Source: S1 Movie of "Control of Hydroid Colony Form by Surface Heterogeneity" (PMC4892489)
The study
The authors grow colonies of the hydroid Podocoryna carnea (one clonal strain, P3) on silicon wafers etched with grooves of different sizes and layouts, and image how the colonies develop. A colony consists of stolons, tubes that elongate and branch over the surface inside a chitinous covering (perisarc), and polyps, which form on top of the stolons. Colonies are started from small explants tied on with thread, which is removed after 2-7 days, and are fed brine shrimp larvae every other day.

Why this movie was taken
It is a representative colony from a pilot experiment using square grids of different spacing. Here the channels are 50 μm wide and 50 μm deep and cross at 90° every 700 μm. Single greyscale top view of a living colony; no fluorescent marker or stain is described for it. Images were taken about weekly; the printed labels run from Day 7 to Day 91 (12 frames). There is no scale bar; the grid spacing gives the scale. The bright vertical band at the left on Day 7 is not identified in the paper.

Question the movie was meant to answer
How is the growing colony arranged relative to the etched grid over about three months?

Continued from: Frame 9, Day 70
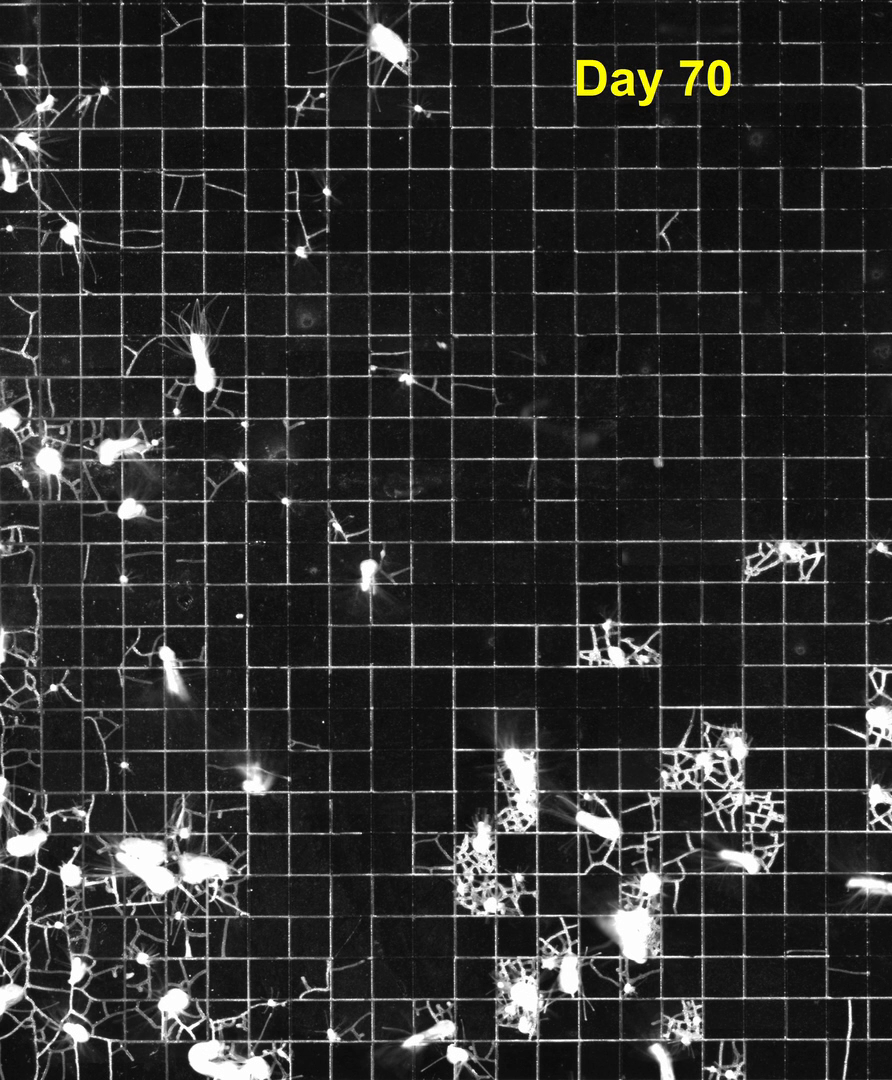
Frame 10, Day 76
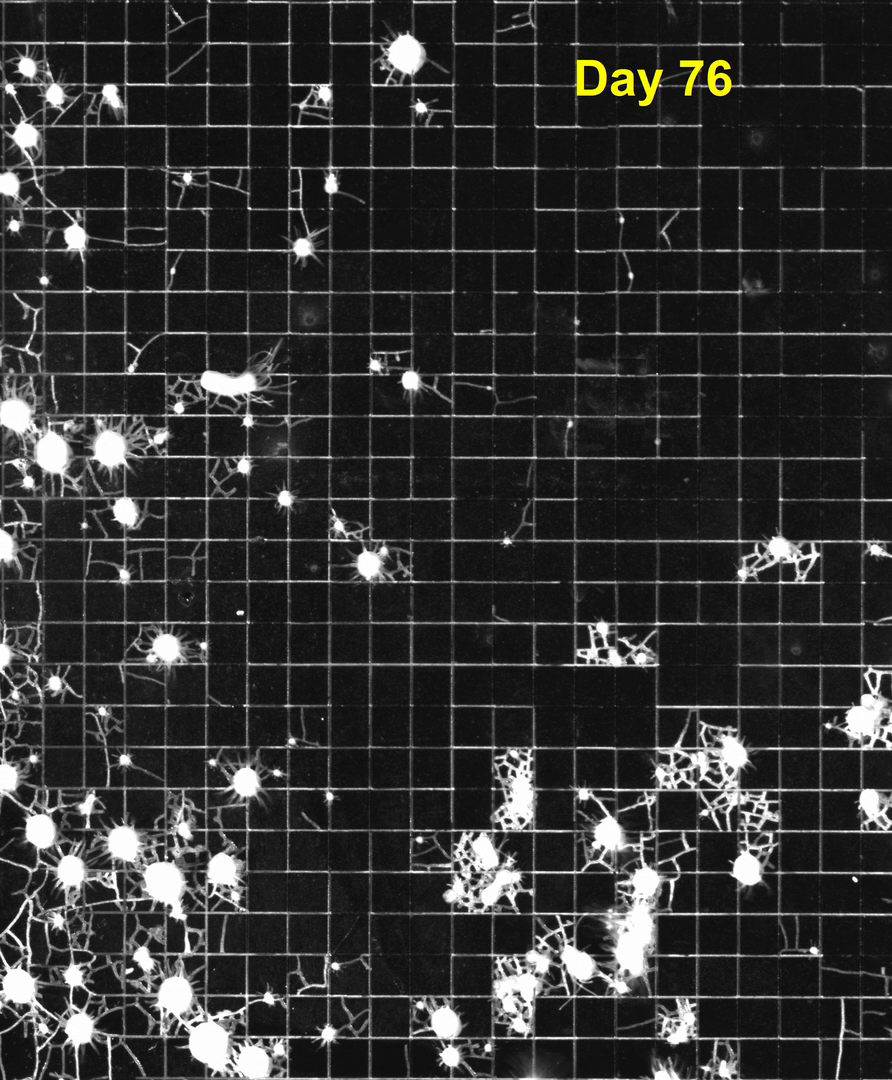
The colony is adding feeding sites on sparsely settled ground: small polyps now stand on or beside several plateau tubes that lacked one at Day 70. They arise in two ways. Some tubes gain a polyp with none visible there earlier: a long curved tube in the lower band-side region, bare since Day 56, and short tubes in the middle region, one of which has lengthened and carries a tentacled polyp at its end. Here sprouts came first. Others are being resettled: the forked tube near the upper band side, which lost its polyp by Day 70, has one again, and a nearby curved tube, occupied at Day 56 and bare since, bears a new small head. The surviving stolon therefore serves as a site for replacement. New oblique tubes in the upper region already bear small heads, so some polyps may form almost with the sprout. The turnover noted at Day 70 now leans toward gain.

Most established polyps have rounded again to about 0.6 mm, with short tentacles radiating around them, though one remains elongated. Recent feeding or disturbance probably explains this second reversible rounding. The apparently merged bodies near the lower band side are now resolved as separate polyps over denser mesh.

Channel stolons keep their courses; the fainter sets along one grid direction are probably a lighting effect, not tissue loss.

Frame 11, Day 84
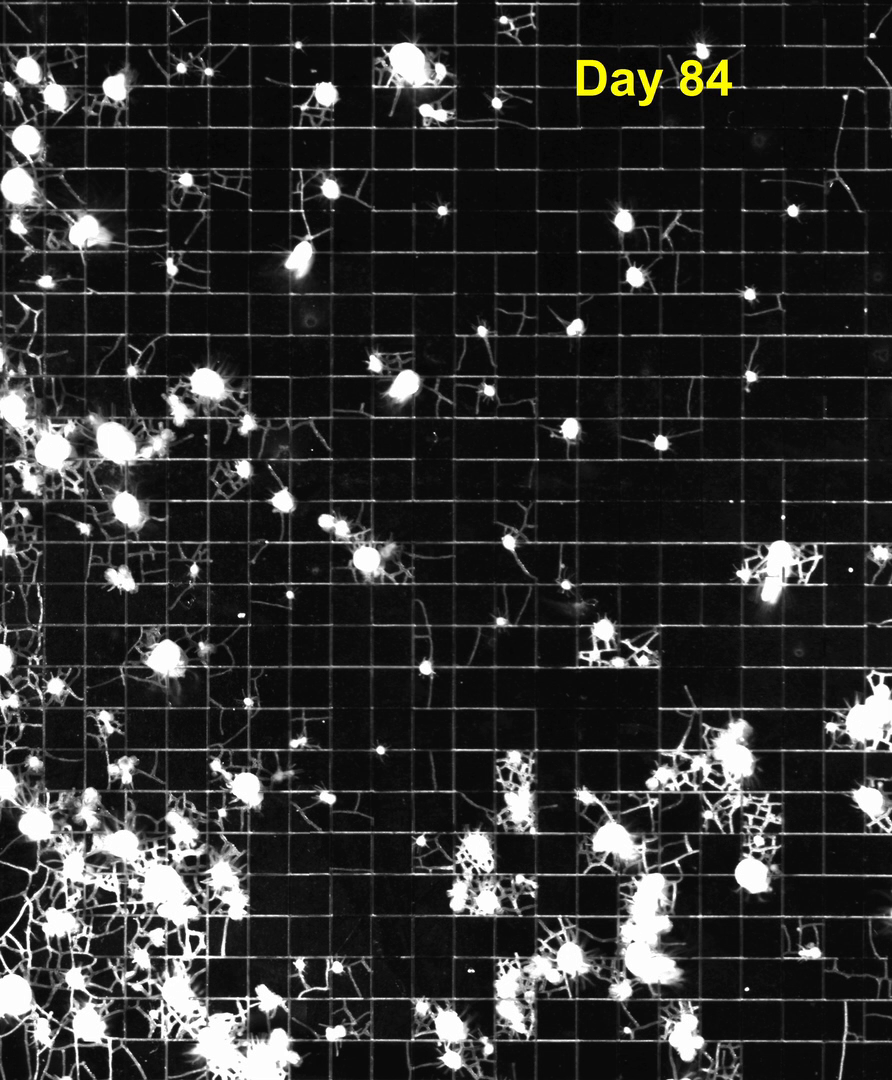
The colony is now starting polyps across the sparsely settled upper and middle region, its fastest gain there so far: the number of distinct bodies roughly doubles in eight days. Several tiny heads present at Day 76 have become tentacled polyps, and others have appeared on unoccupied ground. Some sit on channels with no visible plateau tube, so sprout-first formation is only one route; groove-bound stolons probably bud polyps directly too. More feeding sites should shorten the distance food-laden fluid must travel.

Plateau escape is also spreading. New tubes flank older meshes, and one long tube in the far upper corner runs nearly 2 mm, apparently across two channels; it was absent at Day 76 and its tip already bears a small head. A tube beside an older mesh now has a continuation on the next plateau. Capture at channels is therefore incomplete, although a fresh sprout from the channel stolon could look the same. Most dense meshes still end there, and channel stolons keep their courses.

Older band-side polyps are crowded by small lobed bodies, possibly young or reproductive polyps; brighter exposure there may exaggerate the crowding.

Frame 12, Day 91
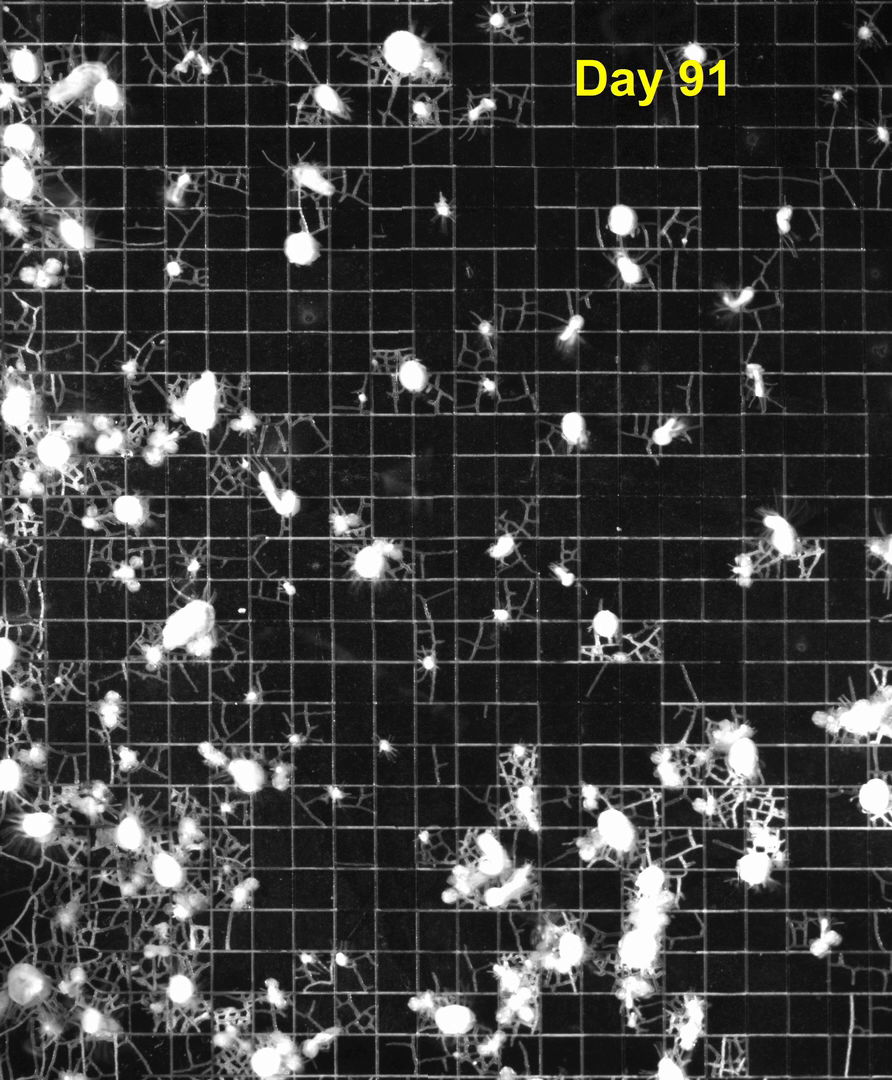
The colony is enlarging the feeding sites it seeded across the upper and middle ground. Several Day 84 dots now have elongated columns or clear tentacle crowns. One is the head at the tip of the long far-corner tube, now a tentacled polyp; tube and head were first seen together, so which came first there is unresolved. Food the polyps capture probably feeds local tube growth: tubes beside many of them have branched into small meshes, and the long curved tube in the middle region has gained cross-links. In this species, feeding one side of a colony is known to give that side larger polyps and a denser stolon network (PMC4567339).

On the band side, a few small polyps have become clusters of rounded lobes. These could be young polyps or reproductive polyps with medusa buds, but no medusa is recognisable. Dimmer exposure separates the Day 84 mass into discrete bodies over a dense mesh.

The channel lines that had faded in one direction are clearer again along the same courses, though still about half as strong as the others, supporting lighting as the cause. After three months, grooves still hold the long-range stolon grid, while irregular meshes fill plateaus mainly around polyps, many ending at channels. Guidance persists, but it is incomplete.

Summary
A *Podocoryna* colony spreads by stolons, tubes that extend and branch, and feeds through polyps that bud from them; known from other work, polyps and stolons share gastrovascular fluid. Here the colony built its transport network first. From Day 7 to Day 14 stolons ran in the channels, turned and branched at right angles, and closed rectangles, probably by fusion. Polyps were recognisable by Day 28, well behind the leading tips, and short oblique tubes already crossed the plateaus beside some of them. From Day 42 these tubes branched into irregular networks bearing further polyps. Between Days 35 and 49 channel growth surged, occupying most of the formerly sparse grid. New polyps followed on the band side by Day 56 and across the upper and middle ground by Days 84-91, accompanied by local meshes. Polyps rounded and re-extended between visits; some were lost from Day 63, while the stolons beneath them persisted and were often resettled. Food captured locally probably supports mesh growth, but nutrient flow was not visible.

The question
The movie answers the arrangement question clearly for this colony. Long-range stolons follow the grid throughout: Days 7-14 show right-angled turns, and Day 49 shows the same during fastest spread. Alignment is incomplete. From Day 28 tubes cross plateaus, and by Days 56-91 irregular meshes fill individual squares, mostly around polyps and often ending at channels. The result is a durable orthogonal framework with later, local infilling. Why it forms is answered only partly. The lower band-side margin, where lit channels stop, is probably ungrooved and offers a partial comparison: from Day 42 stolons leaving the grid there curve and branch irregularly. There is no separate flat control, and empty channels also scatter light. Contact guidance and confinement are therefore inferences.

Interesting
1. Meshes may be the colony's dense phase overflowing too few channels. Here many meshes have straight edges at channels, although some tubes seem to continue beyond. In the same study's movie of channels every 150 μm, the dense network around polyps fills neighbouring channels instead and stays largely orthogonal. So wide plateaus, not loss of guidance, may explain the irregular infill. Spatial pattern: confident; mechanism: moderate, with one colony per spacing. Test with graded spacings, channels of different depths, and hourly imaging of tips meeting channels.

2. Stolons may allow polyp replacement. On one older mesh the large polyp of Day 56 was gone by Day 70, and a small body at the opposite edge, roughly 0.6 mm away, grew into a sizeable polyp by Days 84-91, which favours a new bud over recovery. On another mesh a polyp returned at the same place, so regrowth or recovery from contraction remains possible. A forked band-side tube lost its polyp by Day 70 and had one again at Day 76. Confidence: moderate to high that sites are reused. Test by daily imaging after vital labelling or removal of single polyps.

3. Meshes and polyps may reinforce each other. Sprouts preceded polyps at some sites (Days 49-56 and 70-76), whereas meshes expanded around existing polyps elsewhere (Days 84-91). Local feeding might drive branching: in *P. carnea* food label stays centred on the fed polyp, and an unfed colony side branches less and keeps small polyps (PMC4567339). Association: confident; causation here: low to moderate confidence. Test by feeding selected polyps labelled food, varying ration, or removing polyps and measuring nearby branching.

